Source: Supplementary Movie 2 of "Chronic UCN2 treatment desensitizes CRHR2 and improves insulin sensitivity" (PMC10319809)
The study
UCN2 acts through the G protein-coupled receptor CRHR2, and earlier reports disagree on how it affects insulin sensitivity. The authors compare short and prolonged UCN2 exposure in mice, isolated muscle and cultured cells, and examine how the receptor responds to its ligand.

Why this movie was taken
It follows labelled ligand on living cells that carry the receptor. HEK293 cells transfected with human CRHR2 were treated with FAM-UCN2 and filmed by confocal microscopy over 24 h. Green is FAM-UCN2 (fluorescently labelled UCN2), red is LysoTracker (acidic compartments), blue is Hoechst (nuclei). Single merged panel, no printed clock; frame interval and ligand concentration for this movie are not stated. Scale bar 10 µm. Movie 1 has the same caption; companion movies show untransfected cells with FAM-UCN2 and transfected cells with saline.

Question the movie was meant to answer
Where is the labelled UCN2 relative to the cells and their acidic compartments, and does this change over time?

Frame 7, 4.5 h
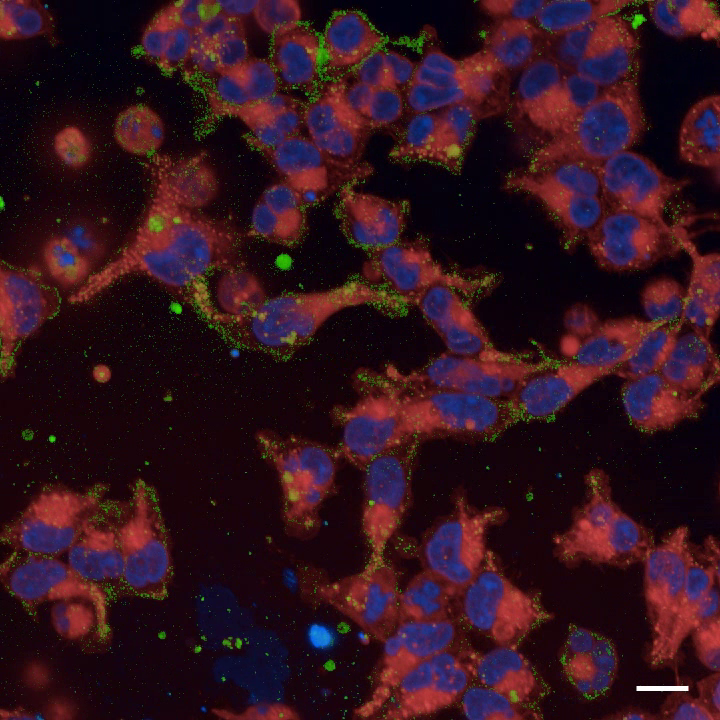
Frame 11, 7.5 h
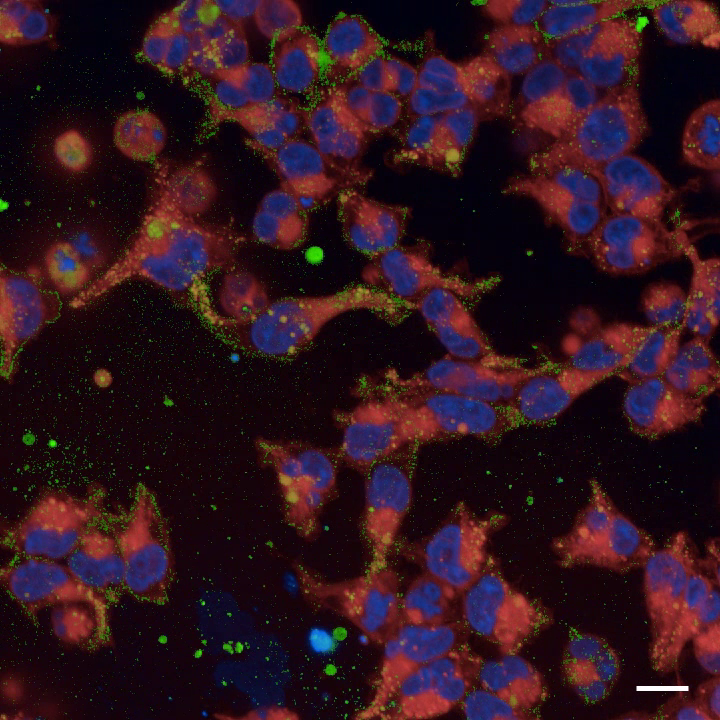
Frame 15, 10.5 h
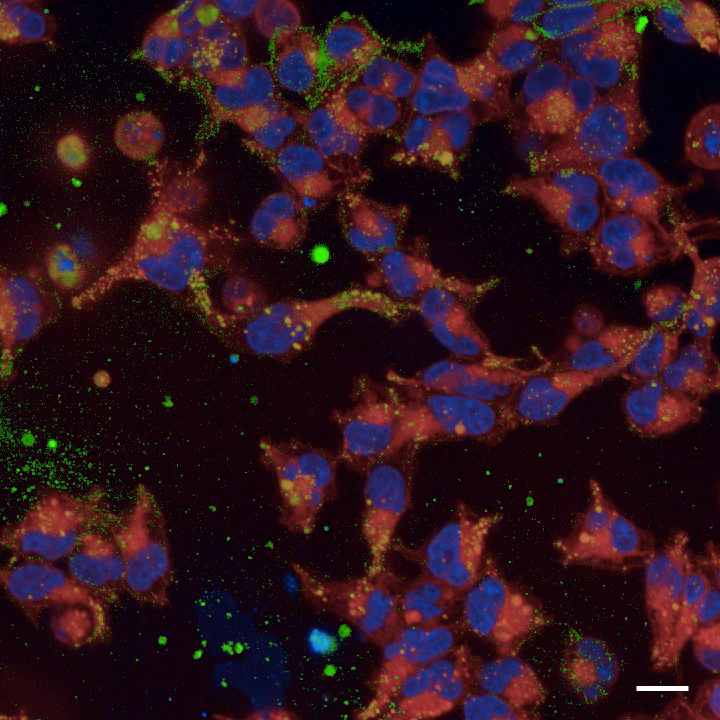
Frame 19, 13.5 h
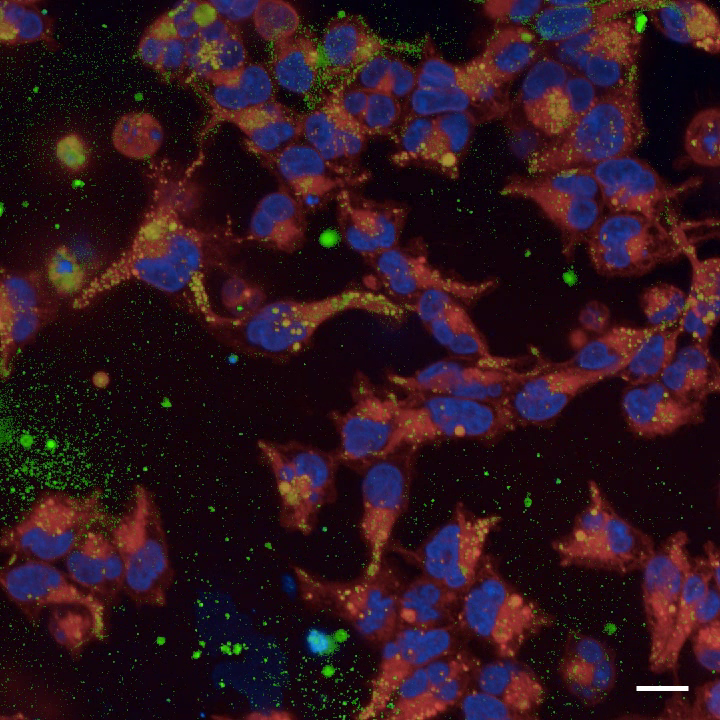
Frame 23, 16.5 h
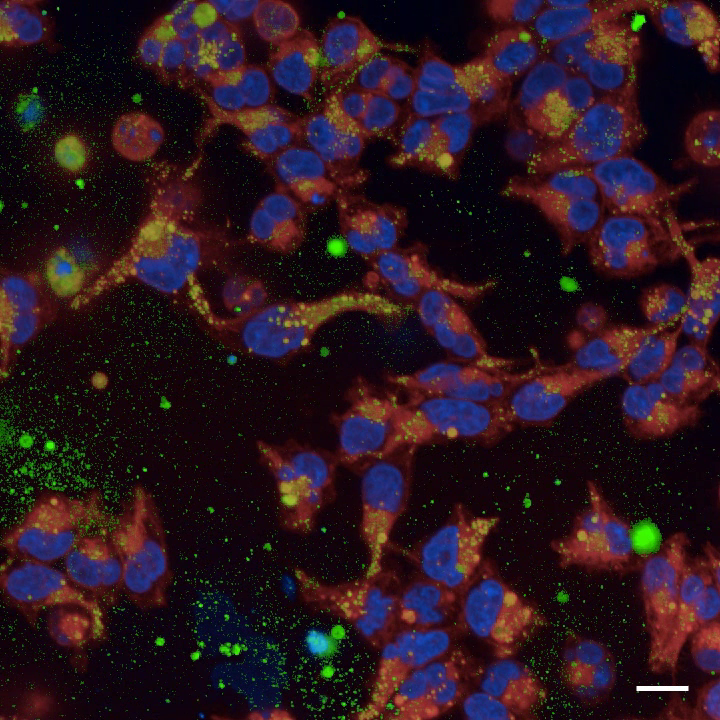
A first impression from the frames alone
Rounded cells lose their ligand coat without an obvious matching gain in acidic bodies. Seen: both rounded cells carry grainy FAM-UCN2 at the margin in the first third of the movie and largely lose it later, yet their interiors stay mainly LysoTracker-dominated with few FAM-rich bodies, unlike the spread cells. Inference: in these cells the coat may leave by dissociation, shedding or proteolysis instead of uptake, so rim loss alone is not evidence of internalisation. Rounded cells are tall, so loaded lysosomes could lie outside this plane.

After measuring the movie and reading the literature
Some round cells lose hormone coat, store little
Two round cells lose their coat of labelled hormone and store little of it visibly, but 4 of 5 other compact cells that lost a coat filled their acidic compartments, so being round does not by itself explain it and where the missing signal went is untested.

The tests that would settle where the hormone goes (z-stack totals, FAM released to the medium, blocked endocytosis, a pH-insensitive label) cannot be run on these movies, so the exit route is untested.

Seen: both named cells lose their FAM-UCN2 coat. Inner rim falls 17.5 to 4.6 in the upper-left cell (A) and 18.3 to 2.7 in the lower one (B), and in-plane total falls 37% and 56%, while nearby background speckle rises. A loss of green gain is not the cause.

A matching acidic gain is not demonstrated in either. Under one rule for all cells, A gains 1.6 and B 7.6 in its LysoTracker-richest core, against 10.1 in a round saline cell that never saw ligand. This goes against my first reading that B's late gain exceeds controls. What remains for B is timing: acid-pool signal rises from 1.3 to 14.1 by frame 13, when the saline cell reads 1.2, and signal gathers into juxtanuclear bodies. Some uptake in B is therefore likely, but membrane above or below the plane could contribute. A contains several small Hoechst bodies in diffuse red and may be unhealthy (inference).

Is it a property of rounded cells? Of seven compact cells that carried and lost a coat, four, all in movie 1, filled acidic bodies (+16 to +45, totals 0.80-1.62 of early), and three (A, B and R10 in movie 1) did not, with totals 0.63, 0.44 and 0.24. Compactness alone is thus not the rule. The three are, however, the most isolated and smoothly round, so a narrower effect is not excluded from so few hand-picked cells. The earlier 27-region correlation was null (p 0.28) but contained bad matches.

The deficit may reflect lysosomes outside the plane, acid dimming of fluorescein (established knowledge), degradation after uptake, or release. None is separated here. Mitotic block of endocytosis predicts a retained coat, the opposite.

At field level the paper's account holds in both ligand movies: rim falls, and acidic FAM rises 3.4 to 48.6 in movie 2 and 4.1 to 31.8 in movie 1, versus 8.7 in saline and 7.2 in untransfected cells at the end. The paper states this transfer, and Fig. 4F shows R10 without comment; the Reporting Summary adds only four repeats. No split by cell shape was found.

The caution that rim loss alone does not prove uptake is sound but ordinary. A useful by-product: late weak yellow also appears in saline cells, so it should not be read as ligand.

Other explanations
1. Dissociation, shedding or surface proteolysis: for, 3 of 7 cells, R10 total x0.24. Against, B's early core rise. About 20% as main route in A/R10, 12% in B; no test of released FAM.
2. Rounding/mitotic block of endocytosis: against, block should retain the coat and 3 of 3 deficit cells lose it; multiple Hoechst lobes persist. About 3%.
3. Dying cell (A only): fragmented Hoechst, diffuse red; stable outline for 24 h against. About 40% contributor; no viability dye.
4. Focus or shape: B's area falls 3,088 to 2,519, R10's rises 1,682 to 2,243; B's blue sharpness is stable. Movie 1 R13 left focus and is excluded. Contributor.
5. Bleaching/display scaling: background and acidic bodies brighten meanwhile. About 5%.
6. Autofluorescence/bleed as late acidic signal: field level saline 0.38 to 8.7, untransfected+ligand 0.44 to 7.2, saline round cell to 10.6. It can account for late gains of A and B in amount, not for the four fillers or B's early rise. Display scaling may differ between movies.

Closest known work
PMC10319809 (source, opened): the nearest; reports surface-to-acidic transfer for transfected cells overall. What is left as new is only that 3 of 7 coat-losing compact cells show a large in-plane deficit, cause unknown.
PMC3924242 (opened): clathrin endocytosis shuts down in early mitotic rounded cells; predicts retention outside, opposite to the coat loss here; these cells are not shown to be mitotic.
PMC4861924 (opened): fluorescein-ligand intensity changes with quenching and pH, so is not amount; a binding assay.
PMC3220666 (search abstract only): FITC pKa 6.4.
PMC8441022 (opened): cites CRHR2 endocytosis increasing with agonist dose/time; clinical trial.
PMC5546484 (opened): EGF endosomes gather juxtanuclearly; another receptor.

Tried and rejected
27-region correlation: compactness vs core gain rho -0.21, p 0.28; gain per coat p 0.29; total p 0.70. A weak null: it includes clumps, edge regions and mismatches ('dumb' early region merged with neighbours; 'tri14' merged with a floating green body), so I do not rely on it and replaced it with outlined single cells.
First-draft statement that B's acid gain exceeds controls: withdrawn; true at fixed red threshold and in level (late 14.1-16.2 vs 8.1-13.8) but its gain under the uniform rule does not exceed the saline round cell.
Not counted in a check: '12' (rim 4.9, filled), '22', '17' and '8' (little coat; '22' and '17' filled, '8' did not), '18' (neighbour signal in the late outline, rim did not fall, no fill). R13 left focus.
Exact mass balance rejected: one plane, pH-dependent dye, 8-bit display.
Literature searches found no closer CRHR2 ligand-uptake imaging.

